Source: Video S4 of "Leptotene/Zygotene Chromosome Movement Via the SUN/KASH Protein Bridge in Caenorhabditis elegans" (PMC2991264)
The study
The authors film SUN-1::GFP in germline nuclei of live adult hermaphrodite worms during early meiotic prophase (leptotene/zygotene, the "transition zone"). SUN-1 is an inner nuclear envelope protein; with its partner ZYG-12 it links chromosome ends to the cytoskeleton. They track its bright accumulations ("aggregates": small foci or larger patches), taken as sites of chromosome end attachment, and compare wild type with meiotic mutants.

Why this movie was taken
It is one of a set on mutants of the synaptonemal complex, the structure that joins paired chromosomes. The genotype is him-3(gk149), a null allele lacking HIM-3, a major lateral element (chromosome axis) component. Greyscale signal is SUN-1::GFP only; chromatin is not shown. The three side-by-side insets are three enlarged, independent nuclei. Worms were mounted in levamisole. Methods give z-stacks (1 µm steps) every 5 s for 15 min, shown as maximum projections; the file has 90 frames, so its exact frame interval is unsure. No clock is given. Scale bar 2 µm.

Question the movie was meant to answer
Without HIM-3, how many SUN-1 aggregates does each nucleus have, where are they, and how, if at all, do they change position or interact over time?

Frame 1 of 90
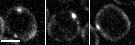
Each inset shows a germline nucleus in early meiotic prophase, when homologous chromosomes must find their partners. SUN-1 spans the inner nuclear membrane and binds ZYG-12 in the outer one, forming a bridge through which cytoplasmic microtubules and dynein can move chromosome ends. In other work, each C. elegans chromosome attaches mainly by one end, its pairing center, and SUN-1 gathers there. Wild-type transition-zone nuclei carry several such aggregates, which travel along the envelope, meet, fuse into patches and separate again.

These nuclei lack HIM-3, so their chromosome axes are defective, and homolog alignment and synapsis are known to fail. The movie tests whether attachment sites still form, move and meet without a normal axis.

SUN-1 can still concentrate locally here, but at few sites. The first nucleus has one strong aggregate and a weaker one almost opposite; the second has one intense aggregate with a faint spot nearby; the third has one compact aggregate. The remaining SUN-1 lines the envelope as an uneven rim, with broad thickenings that may or may not be attachment sites. In other work, him-3 mutants form the X-chromosome aggregate but not the autosomal ones (PMC3591285, PMC3158051). The clear sites here are therefore probably X pairing centers: perhaps two separate X chromosomes in the first nucleus, and paired or unresolved ones in the others. Without a chromatin or pairing-center label, this frame cannot confirm that. Motion cannot yet be judged.

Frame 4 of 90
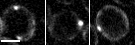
Attachment sites can still be driven along the envelope without HIM-3: in the second nucleus the intense aggregate travels about 1 µm around the nuclear edge. It barely moves at first, then speeds up, stretching along its path before rounding up again. This directed run, while the neighbouring rim stays roughly in place, looks like pulling rather than whole-nucleus drift. Probably dynein on cytoplasmic microtubules pulls through ZYG-12 and SUN-1, so a normal axis is not needed to transmit force to this site. The aggregate reaches the place where the faint spot lay, which is no longer separate; it may have been absorbed, but fading or overlap in projection would look the same.

The other sites move less. In the first nucleus the strong aggregate slides a few tenths of a micron, the weaker one shifts back and forth, and they stay far apart. The third nucleus's aggregate hardly moves, so mobility differs between nuclei. No clear fusion or splitting occurs.

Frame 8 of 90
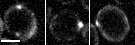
Attachment sites without HIM-3 alternate between moving and pausing. The second nucleus's aggregate, which ran earlier, now largely stalls, ending only about 0.15 µm away. The third nucleus's previously quiet aggregate glides about half a micron along the envelope, slowing once before advancing again and staying compact. The earlier contrast in mobility therefore looks more like timing than a fixed difference between nuclei. Probably each site moves when dynein engages a microtubule productively and stalls when it lets go or opposing pulls balance.

In the first nucleus, the strong aggregate moves about 0.3 µm along the edge. The weaker one dims and slips about 0.4 µm inward in projection, so it probably now lies on the upper or lower nuclear face. Both circle in the same sense, so slight rotation or drift of this nucleus may contribute. With only one aggregate in the third, rotation cannot be excluded there either. No sites meet or split, leaving few partners for fusion.

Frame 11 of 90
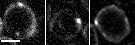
The second nucleus's attachment site starts moving again after its pause. It first slips back about 0.15 µm, then runs about 0.4 µm in one step and slows. The aggregate lengthens along its path and trails a faint SUN-1 tail, as in its earlier run. Probably several ends, or loosely held SUN-1 complexes, are pulled together and lag slightly, although the tail could be ordinary envelope. It does not split.

The third nucleus's aggregate has stalled, shifting only about 0.1 µm, which strengthens the view that each site switches between running and pausing.

In the first nucleus, the weaker site moves about 0.3 µm sideways, then back. The strong one shifts far less sideways but moves about 0.3 µm outward midway. The stretch of rim beside it shifts outward too, by about 0.2 µm, so much of this is a change in the outline of the nucleus rather than travel along the envelope. The different sideways movements still fit rigid rotation poorly. The weaker site also brightens briefly before dimming again, so its earlier dimming was not lasting SUN-1 loss. The two sites stay on opposite sides, and nothing fuses.

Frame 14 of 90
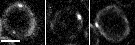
The two attachment sites in the first nucleus move largely independently. The weaker one jumps almost half a micron in a single step, then pauses and slips back slightly, while the strong one stays within about 0.1 µm. Whole-nucleus rotation cannot explain that mismatch, so force probably acts on each site separately, though both could be pulled by the same dynein-microtubule system. The weaker site still lies inside the rim in projection, so its true path over the nuclear face may be longer.

The second nucleus's aggregate idles, then accelerates, covering about 0.3 µm in the last step and lengthening along the envelope. The faint SUN-1 behind it now follows the nuclear edge, making ordinary envelope likelier than lagging chromosome ends. The third nucleus's site reverses: it creeps about 0.3 µm back along the stretch of envelope it glided over earlier, in two short moves separated by a pause, while the nuclear outline stays put.

Every site remains single, and none meet: without HIM-3, movement continues but brings no visible fusion.

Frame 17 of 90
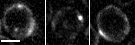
The third nucleus's attachment site makes its longest run so far, nearly 1 µm along the envelope. It creeps at first, covers about 0.6 µm in a single step, then slows. The nuclear outline and the thickened SUN-1 on the opposite side stay put, so in-plane rotation, left open earlier, does not explain this run. Force, probably from dynein, acts on the site itself. The aggregate lengthens along its path, and its faint extension points forward rather than trailing. The leading part may be pulled first, or the aggregate may be running into SUN-1 already in the rim ahead; a true fusion is not clear.

The second nucleus's aggregate stalls again within about 0.1 µm and rounds up, fitting the link between elongation and movement.

In the first nucleus, the weaker site drifts about 0.3 µm farther inward in projection while the strong one barely moves. A spot in the broad rim thickening looks brighter, perhaps a new accumulation, but it is not yet distinct.

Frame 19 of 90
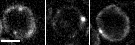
Without HIM-3, the attachment sites keep making short, separate excursions. The second nucleus's aggregate ends its stall and glides about 0.3 µm in two similar steps, while the opposite rim hardly shifts. It stays round throughout, so the link I drew between elongation and movement is not a rule; gentle pulling probably need not stretch a site.

The third nucleus's long run has ended. Its aggregate slips back about 0.15 µm and contracts into a compact focus, although a slight shift of the nuclear outline may contribute. The forward extension fades to near rim level, which argues against stable fusion there.

In the first nucleus, the strong site dims and moves about 0.25 µm inward in projection, probably onto the upper or lower nuclear face, while the weaker one returns about 0.3 µm toward the edge. Because both shift the same way, some tilt of the nucleus is possible. The brighter spot in the rim thickening becomes diffuse, so a stable new accumulation is unsupported. No sites meet.

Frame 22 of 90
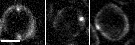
The weaker attachment site in the first nucleus makes another sudden run. It wavers within about 0.15 µm, then moves roughly 0.5 µm in the last step and reaches the edge, broader and brighter. The strong site does the opposite, shifting about 0.25 µm early and then holding nearly still. This mismatch argues against tilt as the main cause, so force probably acts on each site separately. The broadening may be SUN-1 stretched by pulling, or overlap with the rim, which the site now approaches without clearly joining its thickening.

The third nucleus's site also idles, then moves nearly 0.4 µm in the last step, lengthening along the envelope. It is heading back over the stretch covered by its long run, so the site has reversed. The outline shifts less, so drift explains only part of it.

The second nucleus's aggregate briefly elongates with little net travel, then rounds up and moves only about 0.2 µm inward overall. Stretching therefore need not produce a run; opposing pulls are one possibility. No aggregates meet or lastingly split.

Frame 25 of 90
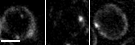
The strong attachment site in the first nucleus makes its fastest move so far, about 0.85 µm in the first step, then stays within roughly 0.1 µm. It leaves the edge for the interior of the projection, so it probably swept onto the upper or lower nuclear face, making its true path longer. The weaker site shifts only about 0.2 µm, and the rim stays put, so force probably acts locally, with dynein pulling and then stalling. I assume this is the same aggregate, since one disappears at the edge as the other appears.

The strong site later dims relative to the rim thickening, where a patch becomes prominent; with the rest of the nucleus darker too, focus could explain this as well as SUN-1 redistribution.

The third nucleus's site continues its return by about 0.35 µm in one step, then stops. That brings it back almost to where its long run began, so the run led to no lasting relocation; outline shift accounts for part. A faint rim patch near the far end of that run does not become a separate aggregate. The second nucleus's site stalls. No aggregates meet.

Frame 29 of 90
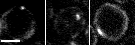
The strong attachment site in the first nucleus returns to the edge, reversing its earlier inward sweep. It barely moves at first, then speeds up, covering about 0.8 µm overall and ending compact and bright. Its recent dimming was therefore not lasting SUN-1 loss, and the patch in the rim thickening spreads out again. The weaker site moves about 0.3 µm in one step and pauses. It then probably slides a similar distance outward onto the nuclear edge, where a bright stretch of SUN-1 is partly hidden by the scale bar, so this is not evidence of dispersal.

The third nucleus's site creeps, then runs about 0.6 µm in the last step, lengthening along a stationary envelope. It heads back toward the faint patch it had left behind, which now blends with its leading end, though this could be ordinary rim. Such reversals probably reflect dynein on differently oriented microtubules pulling in turn.

The second nucleus's aggregate jitters back and forth, then drifts inward, about 0.35 µm net. No clear meeting of aggregates occurs.

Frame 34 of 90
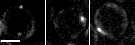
The weaker attachment site in the first nucleus stays visible and mobile. It comes out from beside the scale bar as a distinct focus, slides along the edge toward the rim thickening, then moves about 0.3 µm inward in one step and pauses. The strong site creeps only about 0.2 µm, so the two still move separately and remain almost opposite each other.

The second nucleus's aggregate backs up about 0.3 µm, reverses, and runs roughly 0.5 µm outward in one step. It looks double-lobed during that run, then rounds up, brightens and stalls. Linked ends may have been pulled briefly apart, but movement during z-stack acquisition could also produce two lobes, so this is not a clear split and fusion.

The third nucleus's site finishes its run, lingers, then jumps back nearly 0.4 µm, with SUN-1 trailing along a steady envelope. This resembles opposing or alternating dynein pulls; the tail may be stretched aggregate or ordinary rim. No separate aggregates clearly meet.

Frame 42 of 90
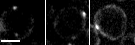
The strong attachment site in the first nucleus again switches abruptly from waiting to running. It wavers within about 0.15 µm, then shifts roughly 0.55 µm along the edge, briefly stretching or doubling along its path before becoming a compact focus. The weaker site drifts about 0.3 µm but scarcely moves during that run, so force probably acts locally rather than turning the nucleus.

The second nucleus's aggregate advances in stages, about 0.5 µm in all, from inside the outline onto the edge. It becomes irregular, with a faint extension toward the rim, then compacts. Opposing pulls could deform a cluster of ends this way, but overlap with the rim could too.

The third nucleus's site creeps about 0.35 µm away from its former tail, which stays behind as part of a continuous rim. That tail was therefore probably envelope SUN-1, perhaps slightly enriched, rather than stretched aggregate. No sites meet, and none splits lastingly.

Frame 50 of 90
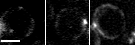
Without HIM-3, attachment sites can still reverse direction quickly. The second nucleus's aggregate first pauses, then backs up about 0.5 µm along the envelope, turns and runs roughly 1.2 µm the other way, with more than half of that in the last step. It stretches into two lobes during the return, then compacts, so again there is no lasting split. The third nucleus's site does likewise: it slides about 0.4 µm into the brighter rim behind it, lengthening, then jumps back about 0.5 µm and slows; a slight outline shift contributes. Both sequences suit pulls by dynein in alternating directions.

In the first nucleus, the weaker site leaves the side of the old rim thickening. It runs about 0.9 µm in two stages, most of it in one step, toward a diffuse mass of SUN-1 on another part of the edge. That mass reaches past this nucleus, so it probably includes a neighbour's envelope. The site lingers beside it as a separate focus, so fusion is not shown. The strong site glides about 0.3 µm, then abruptly gives way to a faint spot slightly ahead. Movement out of focus or SUN-1 dispersal could explain this; earlier recoveries favour the former.

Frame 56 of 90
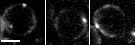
The attachment sites mostly pause here, showing that even potentially mobile sites can stay put for some time. The second nucleus's aggregate retreats about 0.3 µm inward, then returns most of the way to the edge, changing between broad and elongated. The third's creeps about 0.25 µm into the brighter rim and lengthens along the envelope without dividing. Opposing dynein pulls could deform sites this way with little net travel, but weak pulling plus overlap with the rim could too.

In the first nucleus, the strong site flickers and then recovers to a compact, bright focus, so its earlier fading was probably loss of focus rather than SUN-1 dispersal. Late on, both sites shift about 0.3–0.4 µm the same way and the outline follows, so this is mainly nuclear drift, not site-specific pulling. The weaker site rests against the diffuse SUN-1 that this nucleus probably shares with a neighbour, yet remains a distinct focus throughout, which argues against fusion with it.

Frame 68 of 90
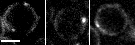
The attachment sites stay in a mainly paused state, broken by short moves in two nuclei. The second nucleus's aggregate only jitters within about 0.2 µm, changing from elongated to rounded and partly back with almost no net travel. It is therefore probably tethered, or pulled about equally in opposing directions. The bright spot that appears beyond its outline probably belongs to a neighbouring nucleus. An aggregate in another neighbour likewise comes close to the third nucleus's far side and withdraws, staying outside its rim.

The third nucleus's site stays nearly still, moves about 0.3 µm over two steps away from the brighter rim behind it, then slips back part of the way. The adjacent outline barely moves, so this looks like a brief dynein pull that is released or countered.

In the first nucleus, the weaker site shifts inward early, partly with the drifting outline, and stays dim for much of the interval. It then moves almost 0.4 µm to the edge over about three frames, sharpens and holds. The outline shifts slightly the other way, so drift does not explain that later move. The strong site backs up, advances about 0.4 µm, then holds.

The two sites remain far apart, and no aggregates meet or split.

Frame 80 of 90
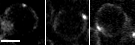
The attachment sites leave their mostly paused state, and the weaker one in the first nucleus becomes the most mobile. It moves about 0.8 µm inward in one step, lingers for several frames, then smears out as it covers a similar distance farther inward and pauses. It is now about 2 µm from the strong site in projection, the closest the two have come. Instead of continuing toward it, the weaker site reverses, covering about 1.2 µm in two steps and stretching on the way. It probably ends as the small focus against the diffuse SUN-1 shared with a neighbour. The strong site meanwhile stays within about 0.25 µm, so force probably acts on the weaker site alone, carrying it over the upper or lower nuclear face and back.

The third nucleus's site runs about 0.8 µm into the brighter rim over several frames, returns about 0.6 µm, then slips forward again, consistent with alternating dynein pulls. Faint SUN-1 remains beside it, but is too diffuse to call a split.

The second nucleus's aggregate stalls, then moves about 0.35 µm over two steps and holds. It stays single, and no aggregates meet.

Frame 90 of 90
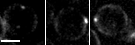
The attachment sites finish with pulls that seem to act on each site separately, and still without meeting. The third nucleus's aggregate waits in the brighter rim, then runs about 0.7 µm over three frames, stretching and dimming along its path, and slows over another 0.3 µm as it compacts. The second nucleus's aggregate also waits, then moves about 0.5 µm in one step, lengthens along the envelope and holds. Both outlines stay nearly put, so dynein is probably pulling the sites rather than turning the nuclei.

In the first nucleus, the weaker site comes away from the diffuse SUN-1 shared with a neighbour and creeps about 0.7 µm back inward, dimming as it goes. Its recovery as a separate focus argues against fusion there. The strong site briefly broadens and shifts about 0.25 µm.

Without HIM-3, these nuclei show one or two clear sites, widely separated where there are two. They move repeatedly but never clearly fuse or lastingly split: movement persists, but partners are few.

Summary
SUN-1 in the inner nuclear membrane and ZYG-12 in the outer one couple chromosome ends to the cytoskeleton. In other work, dynein on microtubules moves these sites so that homologs can meet. Here, nuclei lacking HIM-3 still gather SUN-1 into one or two clear aggregates, and these keep moving to the end. Times are frame numbers because the interval is uncertain.

Sites alternate between pausing and running, and many runs are retraced. The second nucleus's aggregate runs by frame 4 and stalls by frame 8; the third's runs nearly 1 µm by frame 17 and is back by frame 25. In the first nucleus, the strong site sweeps inward by frame 25 and returns by frame 29. Reversals recur by frame 50, mostly pauses fill frames 50–68, and longer moves resume by frames 80–90. The first nucleus's two sites take uncorrelated steps and many runs exceed any outline shift, so force probably acts locally. Nuclei also drift: the second by more than half a micron over the first 20 or so frames, the first around frame 55. Some sites lengthen during runs, but none clearly fuses or lastingly splits.

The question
The movie answers partly. The first nucleus has two aggregates, roughly opposite (frames 1, 14, 25). The weaker can be followed almost throughout, though the scale bar partly hides it near frame 29; the strong one fades briefly around frames 46–48. The second and third each have one clear aggregate throughout; the second's faint neighbouring spot is lost by frame 4. Sites lie mainly at the nuclear edge, with excursions inward in projection (frames 25, 80, 90). They change position by intermittent, reversible movements (frames 17, 50, 90), but no interaction is seen: the first nucleus's two sites never come closer than about 2 µm in projection (frame 76).

In the study's movie of SUN-1::GFP in sun-1(ok1282), without the him-3 mutation, nuclei carry several aggregates that gather into elongated patches. The scarcity here fits reports that him-3 mutants form the X-chromosome aggregate but not the autosomal ones (PMC3591285, PMC3158051). The sites seen are therefore probably X pairing centers, two separate ones in the first nucleus. Three selected nuclei, rim overlap and focus changes limit the count, and without a chromosome label their identity remains unproven.

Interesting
1. Single sites travel repeatedly yet remain in one sector of the envelope, about 50–60° wide once nuclear drift is allowed for (second and third nuclei, frames 1–90). They may be tethered by chromatin, or microtubules may be locally biased. Confinement is moderately certain, its cause unknown. Three-dimensional tracking, corrected for drift, with labelled microtubules could test this.

2. Aggregates sometimes lengthen or look double-lobed during movement, then compact (frames 17, 31, 49). Linked ends, or a deformable SUN-1 patch, may be pulled unevenly. The link is weak: in the second nucleus longer steps go with only slightly greater elongation, in the third there is no relation, rim overlap interferes, and z-stack timing could mimic lobes. Faster imaging with HIM-8 and the ZIM proteins labelled would show whether a site holds one X end, two, or autosomal ends.

3. The first nucleus's two sites differ in brightness, and the dimmer one makes more of the large steps (about 15 over 0.3 µm, against 6), though the strong one makes the largest (frame 23). SUN-1 load may affect mobility. This is low confidence, from one nucleus, because dim sites are also located less precisely; correlating intensity with speed across many nuclei, with dynein depleted as a control, would test it.

